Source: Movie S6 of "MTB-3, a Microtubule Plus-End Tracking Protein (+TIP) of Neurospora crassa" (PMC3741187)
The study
The authors study MTB-3, the homologue of the microtubule plus-end protein EB1 in the filamentous fungus Neurospora crassa. They tag it with GFP to follow where it goes, and they examine strains in which the mtb-3 gene is deleted.

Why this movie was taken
It is the wild-type reference for a companion movie of the mtb-3 deletion mutant carrying the same marker. It shows a living hypha that has mtb-3 and expresses beta-tubulin-GFP (green), which labels microtubules. No drug treatment is mentioned. There is a single panel, one green channel, imaged by laser scanning confocal microscopy (100x oil objective) with the hypha on an inverted agar block. The rounded end of the hypha is its apex. The printed clock runs from 0.0 to 116.7 s; the file has 61 frames but only about 24 distinct images, so roughly 5 s apart (estimated). No scale bar is visible in the frames supplied.

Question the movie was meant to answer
How are microtubules arranged in a wild-type hypha, at the apex and further back, and how, if at all, do they change over time?

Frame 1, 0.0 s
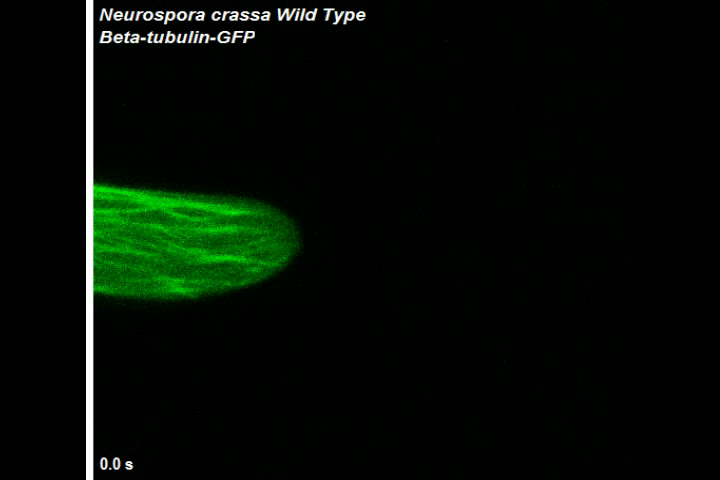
A Neurospora hypha is a tubular, multinucleate cell that grows only at its apex, where secretory vesicles gather in the Spitzenkörper and then fuse to add membrane and wall. Microtubules, polymers of alpha- and beta-tubulin, are thought to be the long-range tracks along which kinesins and dynein move vesicles and organelles, before actin takes over near the Spitzenkörper [PMC5133687]. In Neurospora both plus and minus ends occur at hyphal tips, so the array has mixed polarity [PMC5133687]; EB1-family proteins such as MTB-3 bind growing plus ends and help regulate their dynamics. Here mtb-3 is intact, so this cell sets the normal standard of microtubule arrangement and turnover against which the deletion mutant will be judged.

At the start, the hypha has a polarized array: beta-tubulin-GFP marks many gently wavy filaments running mostly along the growth axis, some converging or crossing at shallow angles. The brightest strands are probably several microtubules lying together, since single ones are hard to resolve at this density. Filaments continue into the base of the dome, but the extreme apex shows mainly a dimmer, diffuse signal, probably unpolymerized tubulin plus microtubules too short or out of focus to resolve. The smooth, tapered dome fits a growing tip, but one frame cannot show extension or microtubule turnover.

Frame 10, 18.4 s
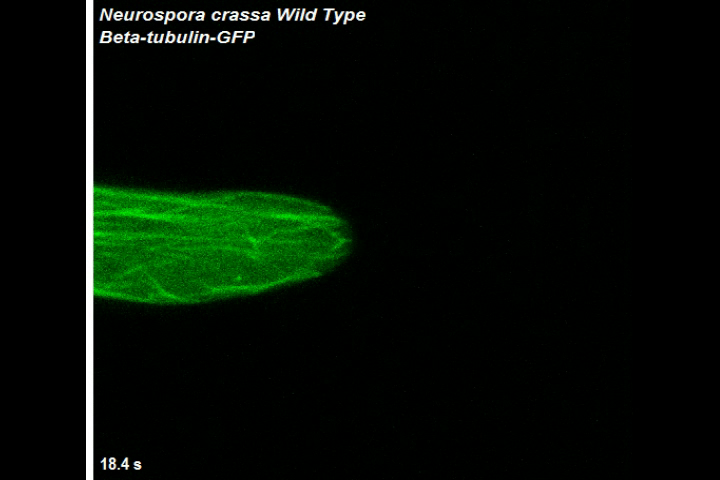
The hypha is growing, and its microtubule array is rebuilt as the tip moves. The apex advances steadily by about 0.4 hyphal diameter in 18 s, presumably as turgor expands the dome while vesicles add membrane and wall.

Beta-tubulin-GFP filaments now reach the extreme apex, where short ones meet at an angle just beneath the membrane. Some also reached it at 6.2 s, but few at 12.3 s, so the diffuse apex in my first note was not a lasting exclusion zone. Plus ends probably grow into the dome, then shrink or bend away, although filaments leaving the optical section could look the same.

Behind the tip, long axial filaments persist alongside oblique ones and a bright strand following one flank. A small branched cluster seen at 12.3 s has moved forward about as far as the tip, suggesting that cytoplasmic flow or motors carry some microtubules along. At about 6 s between images, individual growth and shrinkage cannot be followed.

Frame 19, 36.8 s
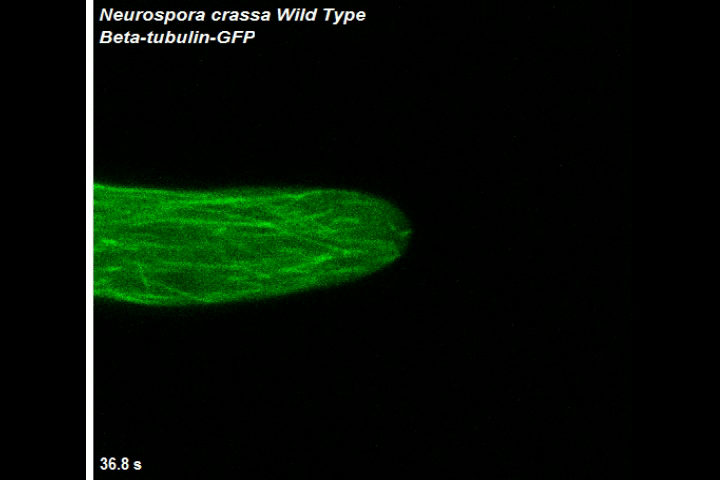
The hypha keeps extending steadily, adding slightly more than 0.4 diameter, while its microtubules are rearranged within seconds. Turnover at the apex is therefore compatible with sustained growth.

Beta-tubulin-GFP at the tip changes with every image. At 24.5 s, filaments along one flank run toward a bright spot at the apex. At 30.6 s, the spot sits just behind a dim rim, and now short filaments touch the apical edge again. This supports repeated, brief visits by microtubule ends, though movement through the focal plane remains possible.

Behind the dome, the bright flank strand fades by 24.5 s, while a long, bent strand crosses toward the midline. It is still recognizable at 30.6 s but has given way to shorter, crossing segments now. Depolymerization, unbundling or sliding could each do this. Forked filaments again stay near the advancing tip, consistent with forward transport, but they change shape too much to be certain they are the same ones. An oblique filament farther back holds roughly its place, so the array probably does not move forward as one unit.

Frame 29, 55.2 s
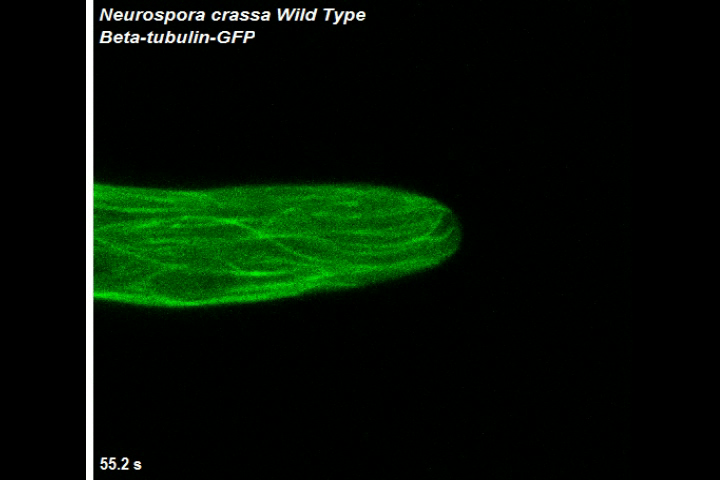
The hypha keeps growing at a steady pace, by roughly 0.4 diameter, while its apical microtubules shift from converging on the tip to curving across it. At 42.9 s, filaments from both flanks converge toward the apex. By 49.0 s, a thick strand ends in a bright point to one side of it, and now long filaments bend sharply along the inside of the dome, bordering a small tubulin-poor patch just behind the apex. This supports my earlier suggestion that microtubules bend at the tip. Plus ends probably keep growing after meeting the cortex and are deflected by it, although sliding could also bend them. The patch lies where a Spitzenkörper would be expected, but that structure is not labelled here.

Farther back, a long sinuous strand persists from 49.0 s, and its crossing point moves forward about as far as the tip does. A tubulin-poor oval near one flank, perhaps a nucleus or vacuole and recognizable since 36.8 s, creeps forward at only about half the tip's pace. Part of the array therefore seems to travel with the tip, by flow or motor-driven sliding, while some contents near the flank lag.

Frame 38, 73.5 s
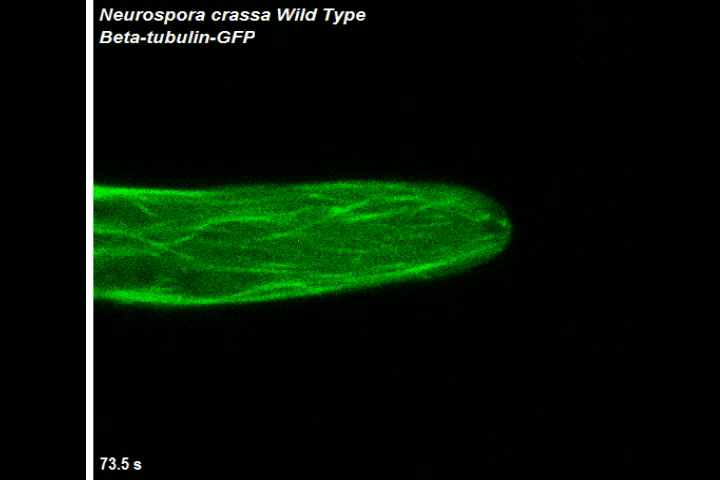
The hypha extends steadily, again by about 0.4 diameter, while its apical microtubules return from bending across the dome to converging on the tip. By 61.2 s, the bent filaments have given way to strands crossing in the dome. At 67.4 s, filaments from both flanks meet at the apex, and now two short, bright tubulin spots remain there, perhaps filament ends or overlaps seen partly end-on. Convergence is therefore a recurrent but transient state, consistent with continual renewal of tracks to the growth site. A small tubulin-poor area persists just behind the apex at 61.2, 67.4 and 73.5 s and advances with it. In Neurospora hyphae stained for both, such a microtubule-depleted zone coincides with the Spitzenkörper [PMC6613077], so that is its likely identity, although no vesicle marker tests it here.

Farther back, the sinuous strand can no longer be recognized with confidence by 61.2 s, and a different kinked strand now lies there, so even long filaments or bundles are rearranged within seconds. The tubulin-poor oval near the flank becomes faint and lags behind, while a darker tubulin-poor region comes into view behind it at 61.2 s and then moves forward about as fast as the tip, consistent with bulk flow carrying large contents along.

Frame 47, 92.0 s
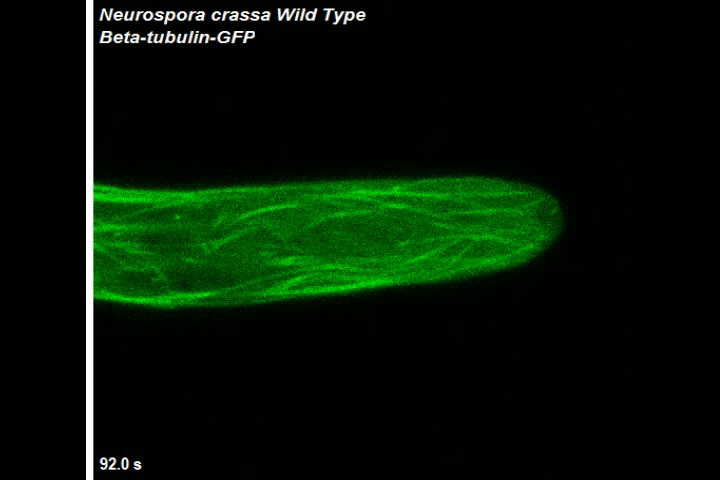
The hypha keeps extending at its steady pace, again by about 0.4 diameter, while microtubules reorganize around the small tubulin-poor zone at the growing tip. At 79.7 s, filaments from both flanks converge and mostly end just behind a dim apical cap. By 85.9 s, one curves along the inside of the dome to a bright point beside a small dark spot, and now short filaments flank a dimmer, vaguer area near the apex. The zone has kept its place relative to the advancing tip since about 55 s, which favours the Spitzenkörper over a chance gap between filament ends, though a gap cannot be excluded in any one image.

Farther back, long strands now bow around a wide tubulin-poor region, perhaps displaced by organelles out of contrast here. About three diameters behind the tip, smaller dark regions and a bright spot, perhaps a short microtubule or a spindle pole body, move forward between 85.9 and 92.0 s nearly as far as the tip. Filaments around them shift forward too, so bulk flow of the cytoplasm is more likely than motor transport of single microtubules.

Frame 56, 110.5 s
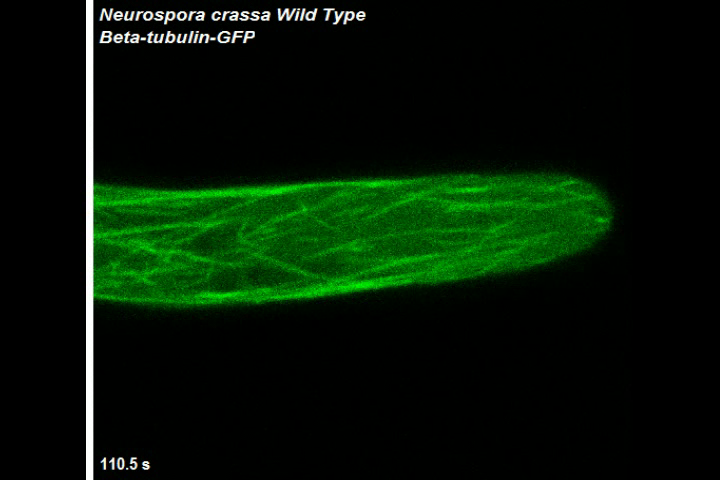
The hypha keeps extending at about 0.4 diameter in 18 s while microtubules first close in on the growing tip, then largely clear from it. At 98.1 s, thick strands slant from one flank toward a small dim area just behind the apex. By 104.3 s, filaments run through that position to the apical edge, and now only a short, bright tubulin segment remains there, with most longer filaments ending behind it. This does not rule out a Spitzenkörper: in Neurospora, microtubules are known to cross its position at times and often end at the apical wall [PMC6613077], so it would be a zone they tend to avoid rather than a barrier. Arrival within 6 s fits plus-end growth, and the later loss fits shrinkage, but sliding or leaving focus remain possible.

Farther back, the wide tubulin-poor region is crossed by filaments by 104.3 s. The dark regions about three diameters behind the tip, the filaments between them and a V-shaped group at their front all keep nearly constant distance from the advancing apex. This rear cytoplasm therefore moves forward almost as a whole, as bulk flow would do, while individual filaments are still remodelled within it: curled ones give way to longer crossing strands.

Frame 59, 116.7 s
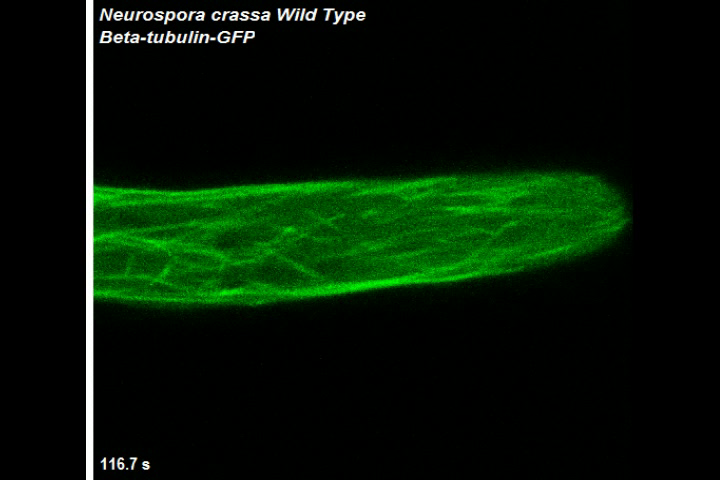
The hypha keeps its growth rate, adding about 0.13 diameter in 6 s, while microtubules return to the apex it had largely cleared. Beta-tubulin-GFP now marks a strand along one flank that reaches the very tip, with short filaments angling in beside it, while the opposite shoulder of the dome has become diffuse. The tip has just reached the edge of the imaged field, so its foremost rim may be cut off. Plus-end growth toward the apex probably restores these tracks, although sliding or refocusing could contribute.

Behind the dome, a kinked filament stays almost in place as the tip advances. About three diameters back, by contrast, dark tubulin-poor regions and the short transverse filaments between them again move forward nearly as far as the tip. The V-shaped group opens into crossing strands there; the front end of one arm stays nearly fixed, which shortening of a filament carried forward by flow could explain.

Over the whole movie, this wild-type cell combines a mainly axial array with apical microtubules that repeatedly converge, bend and withdraw within seconds, without visibly interrupting growth. Farther back, much of the array is also carried forward with the cytoplasm. MTB-3's role in this turnover can only be judged against the mutant.

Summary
This Neurospora hypha grows at its apex while continually rebuilding the microtubules that are thought, from other work, to carry vesicles and organelles. It advances roughly two and a half hyphal diameters in 116.7 s, at a nearly steady rate that is perhaps slightly faster during the first 37 s. At 0.0 s, beta-tubulin-GFP marks wavy, mainly axial filaments behind a diffuse apex. Filaments reach the extreme tip by 18.4 s and touch it again at 36.8 s. They curve inside the dome at 55.2 s, converge at the apex at 67.4–73.5 s, largely clear from it at 110.5 s and return by 116.7 s. Between about 55 and 92 s they surround a small tubulin-poor zone that travels just behind the apex, probably the Spitzenkörper. Plus-end growth, shrinkage and cortical deflection probably contribute, but sliding and movement through focus could look similar. Behind the tip, flank strands often last while interior filaments kink, cross and disappear within seconds. About two to three diameters back, interior filaments and tubulin-poor regions move forward nearly as fast as the tip, most consistently after about 80 s, as bulk cytoplasmic flow would do; a few features near the flank or the dome lag. Growth continues through every visible rearrangement.

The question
The movie answers clearly how the visible array is arranged: mostly longitudinal along the hypha, with oblique crossings and filaments that enter the dome. Convergence shows at 42.9 and 67.4 s, and the frames at 92.0 and 116.7 s show the contrast between long flank strands and a more irregular interior farther back. It also shows clearly that the pattern changes, because apical and subapical filaments differ between successive images about 6 s apart. Part of that change in the rear is forward translation with the cytoplasm. It answers only partly how the rest changes: polymerization, shortening, sliding, bending and focal shifts cannot be separated at this interval, and no polarity or polymerization rates are measured. MTB-3's contribution is not tested without the mutant.

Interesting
First, the growth axis tilts gently toward one flank, and by 73.5–116.7 s a bright strand runs along the opposite flank. Microtubules might help steer the tip, or simply follow its curvature. In hyphae pressed against walls, microtubules instead gather on the inside of a bend [PMC6613077], so this strand on the outer side may have another cause. The tilt is fairly clear, but the link is speculative. Tracking many hyphae with a Spitzenkörper marker, with and without microtubule depolymerization, would test it.

Second, tubulin-poor regions about three diameters behind the tip keep nearly constant distance from it during the last 30 s, together with the filaments between them. They might be nuclei or vacuoles carried by bulk flow. I am confident of the shared motion but not of their identity or of what drives it. Nuclear and vacuolar markers, with bleached marks on microtubules to separate translation from growth, would test this.

Third, the small tubulin-poor zone behind the apex appears in successive images from about 55 to 92 s, yet filaments occupy its position by 104.3 s. A microtubule-depleted zone that coincides with the Spitzenkörper, and that microtubules occasionally cross, is known in Neurospora [PMC6613077]. My confidence that this is the same structure is moderate. Fast two-channel imaging with a vesicle marker would confirm it and show whether the later filling reflects crossing or a change of focus.

